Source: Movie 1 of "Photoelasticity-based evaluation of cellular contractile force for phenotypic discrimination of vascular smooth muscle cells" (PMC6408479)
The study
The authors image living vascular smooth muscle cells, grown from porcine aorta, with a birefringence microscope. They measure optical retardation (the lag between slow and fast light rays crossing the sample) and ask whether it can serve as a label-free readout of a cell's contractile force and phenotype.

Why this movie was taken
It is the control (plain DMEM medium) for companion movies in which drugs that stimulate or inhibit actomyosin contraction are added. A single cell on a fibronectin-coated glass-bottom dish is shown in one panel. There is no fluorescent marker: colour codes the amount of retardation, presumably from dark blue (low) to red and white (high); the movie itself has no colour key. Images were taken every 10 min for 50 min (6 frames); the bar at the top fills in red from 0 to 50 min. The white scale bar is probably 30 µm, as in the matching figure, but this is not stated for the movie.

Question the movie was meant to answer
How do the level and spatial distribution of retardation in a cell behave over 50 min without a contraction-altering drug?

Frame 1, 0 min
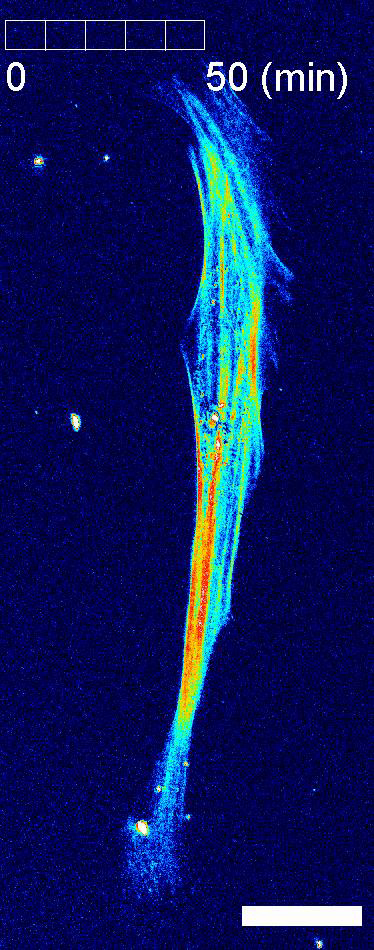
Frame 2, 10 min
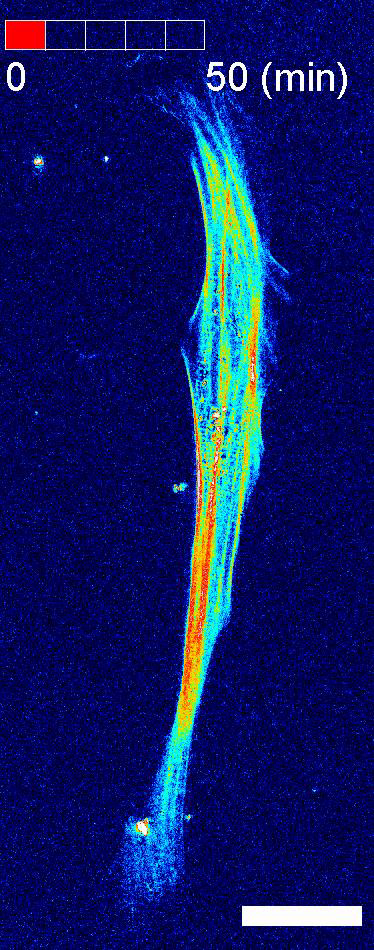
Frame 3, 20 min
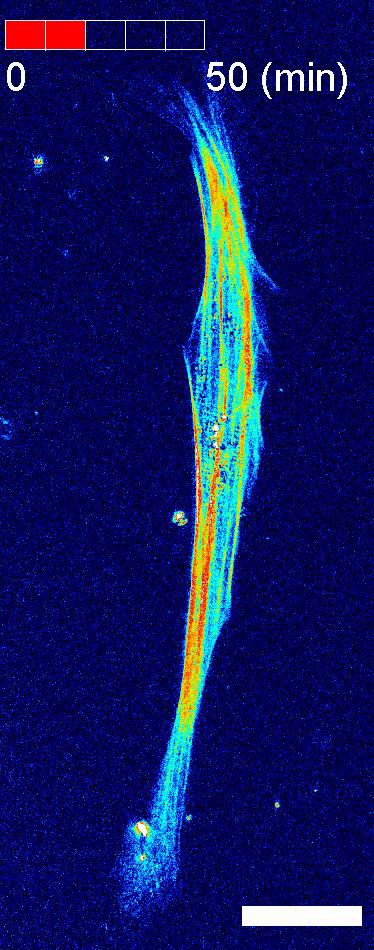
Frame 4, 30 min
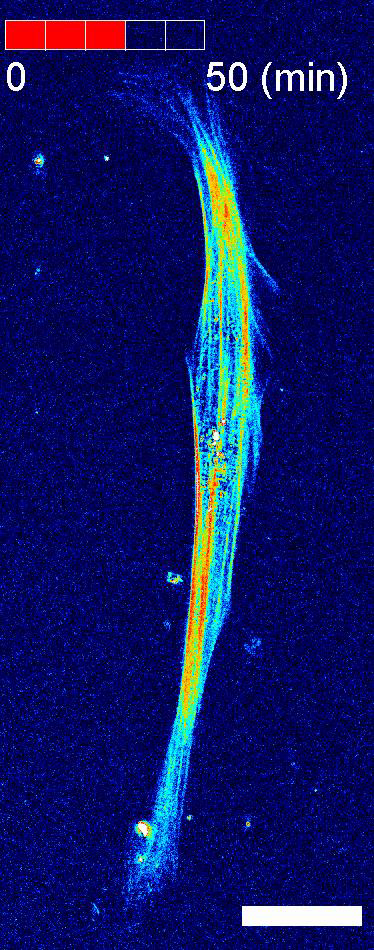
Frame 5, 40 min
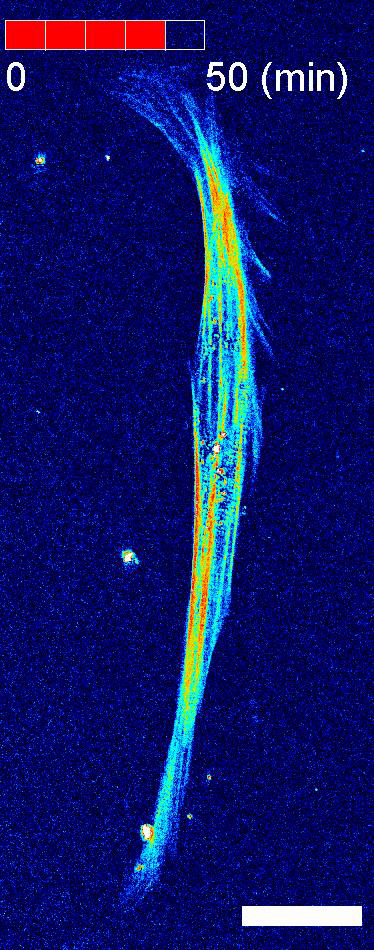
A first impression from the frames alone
Connected bundles of one undrugged cell drift in opposite directions. Seen: after a shared rise at 10 min, retardation falls in the shaft (especially its far part) and in the flank bundle beside the mid-region until 40 min, while the broad-end core stays high or rises. The shaft keeps its width and shape. Known: bundles in series at mechanical balance should carry matching tension unless adhesions along the way take up the difference. Inference: either intermediate adhesions isolate the two halves mechanically, or retardation here reports filament amount and order rather than tension. This bears directly on whether retardation can serve as a force readout. A focus change that differs along the cell is a possible alternative.

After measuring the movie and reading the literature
Bright spots shift as cell fibres bunch together
In one undrugged muscle cell the optical signal fades in the narrow shaft and brightens at the broad end, as the authors already reported, and roughly half to 70% of that contrast goes away when the signal is added up across the cell's width, because the broad end narrows.

The cause of this pattern cannot be settled from the movie: it is one control cell, in one plane, with no actin label, no traction map and no repeat. What follows separates what is seen from what is inferred.

A smooth muscle cell pulls through bundles of actin, and these bundles delay one polarisation of light. The first reader saw the shaft dim while the broad end brightened. This per-pixel change is real. After decoding the colours, the far shaft falls from about 0.69 to 0.55 nm at 40 min, while the broad core rises from 0.46 to about 0.59 nm. The authors had already marked it, in the same cell, with an arrow and arrowhead in Fig. 2a, and discussed it as stress fibres changing position and structure with uneven local force.

The core also narrows by about a third, while the far shaft keeps its width. Loose fibres gather into one bright band. When retardation is summed across the cell, core, mid-region and shaft rise and fall largely together: at 40 min they stand at 0.80, 0.70, 0.81 and 0.76 of their starting values. The core-to-far-shaft contrast at 50 min shrinks from 1.52 to 1.17.

This correction has limits. With other plausible colour scales the contrast shrinks from 1.84 to 1.36, or from 1.39 to 1.10; the share removed is 50 to 71% on a log scale. Under one scale the summed drifts still end in opposite directions. The far shaft does not fully recover (0.83), and its edge softens slightly, so focus, actin loss or local force could each contribute.

The shared rise and fall also needs care. Two stationary debris particles dim at 30-40 min, though they lack the 10-min rise and are partly clipped. Dividing by the debris removes the shaft's fall between 10 and 30 min and weakens the synchrony between core and far shaft. The average control curve over 18 cells has a similar course by eye.

Neither drug movie (0 of 2) shows sustained opposite drifts, although brief ones occur.

Sideways fusion of actin bundles is known in U2OS cells, where it came with stronger traction; gathering here therefore does not exclude a change in force. Mechanical isolation of the two halves is neither shown nor excluded, and whether retardation reports tension or filament packing stays open. The shift itself is in the source paper; only the width correction and debris check are added here, for one cell.

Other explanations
(a) Local stress-fibre force changes unevenly (authors' reading). For: whole-cell retardation follows contraction drugs (Fig. 2d) and correlates with total traction across 13 cells, r2 = 0.38; a residual contrast remains. Against: local force was not measured; narrowing accounts for about half or more of the contrast. About 15% as main cause, and it may explain the residual.

(b) Focus differing along the cell. For: single plane, mild far-shaft edge softening, debris dimming. Against: fine detail in the shaft does not decline and the core narrowing is directly visible. About 15% as main cause; a serious candidate for the residual.

(c) Mechanical isolation by intermediate adhesions (first reader). No adhesion marker; the movie neither shows nor excludes it. Against needing it: summed signals largely move together, and bright shaft and bright core bundles do not look like one bundle in series (visual). About 3%.

(d) Retardation reports filament amount and order rather than tension (first reader's second branch). Partly overlaps with our packing explanation and with alternatives the authors list. Without an actin or force measurement, tension as an additional contributor is not excluded. Undecided.

(e) Colour scaling alone. Changing the scale changes the size of the effect but not the existence of the per-pixel contrast. About 3%.

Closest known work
PMC6408479 (source paper, opened): same cell, same shift, already interpreted. What is left beyond it: only the regional width correction and the debris check.

PMC4714978 (Tojkander 2015, opened at passages): thin arcs fuse sideways into thicker contractile bundles in U2OS cells. Same: sideways gathering. Differs: transverse arcs, fluorescent markers, another cell type; thicker bundles there had stronger traction, so gathering does not exclude a force change.

PMC4352062 (Soine 2015, opened at passages; abstract): different bundles in one U2OS cell carry different tension. Differs: traction modelling, no retardation time course.

Searches on birefringence of living actin bundles found nothing closer in the open collection.

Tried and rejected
An arbitrary jet-like scale was replaced by anchors from the printed bar, then two further scales were tested: direction of per-pixel contrast holds, but the share removed by width correction ranges from 50 to 71%, so 'mostly removed' was narrowed. A first debris measurement with a large box suggested a 10-min rise; a local annulus removed it. Mask thresholds 0.08, 0.12 and 0.18 barely change the fixed-ROI sums for core, mid and shaft. Threshold width could shrink through dimming alone, so a threshold-free width was measured and confirmed the narrowing. The row-block bootstrap interval covers neither instrument error nor colour-scale error and is not used as evidence. Positive control: the decoding finds opposite overall responses in the two drug movies; their bands are coarse, and movie 3 is diagonal.

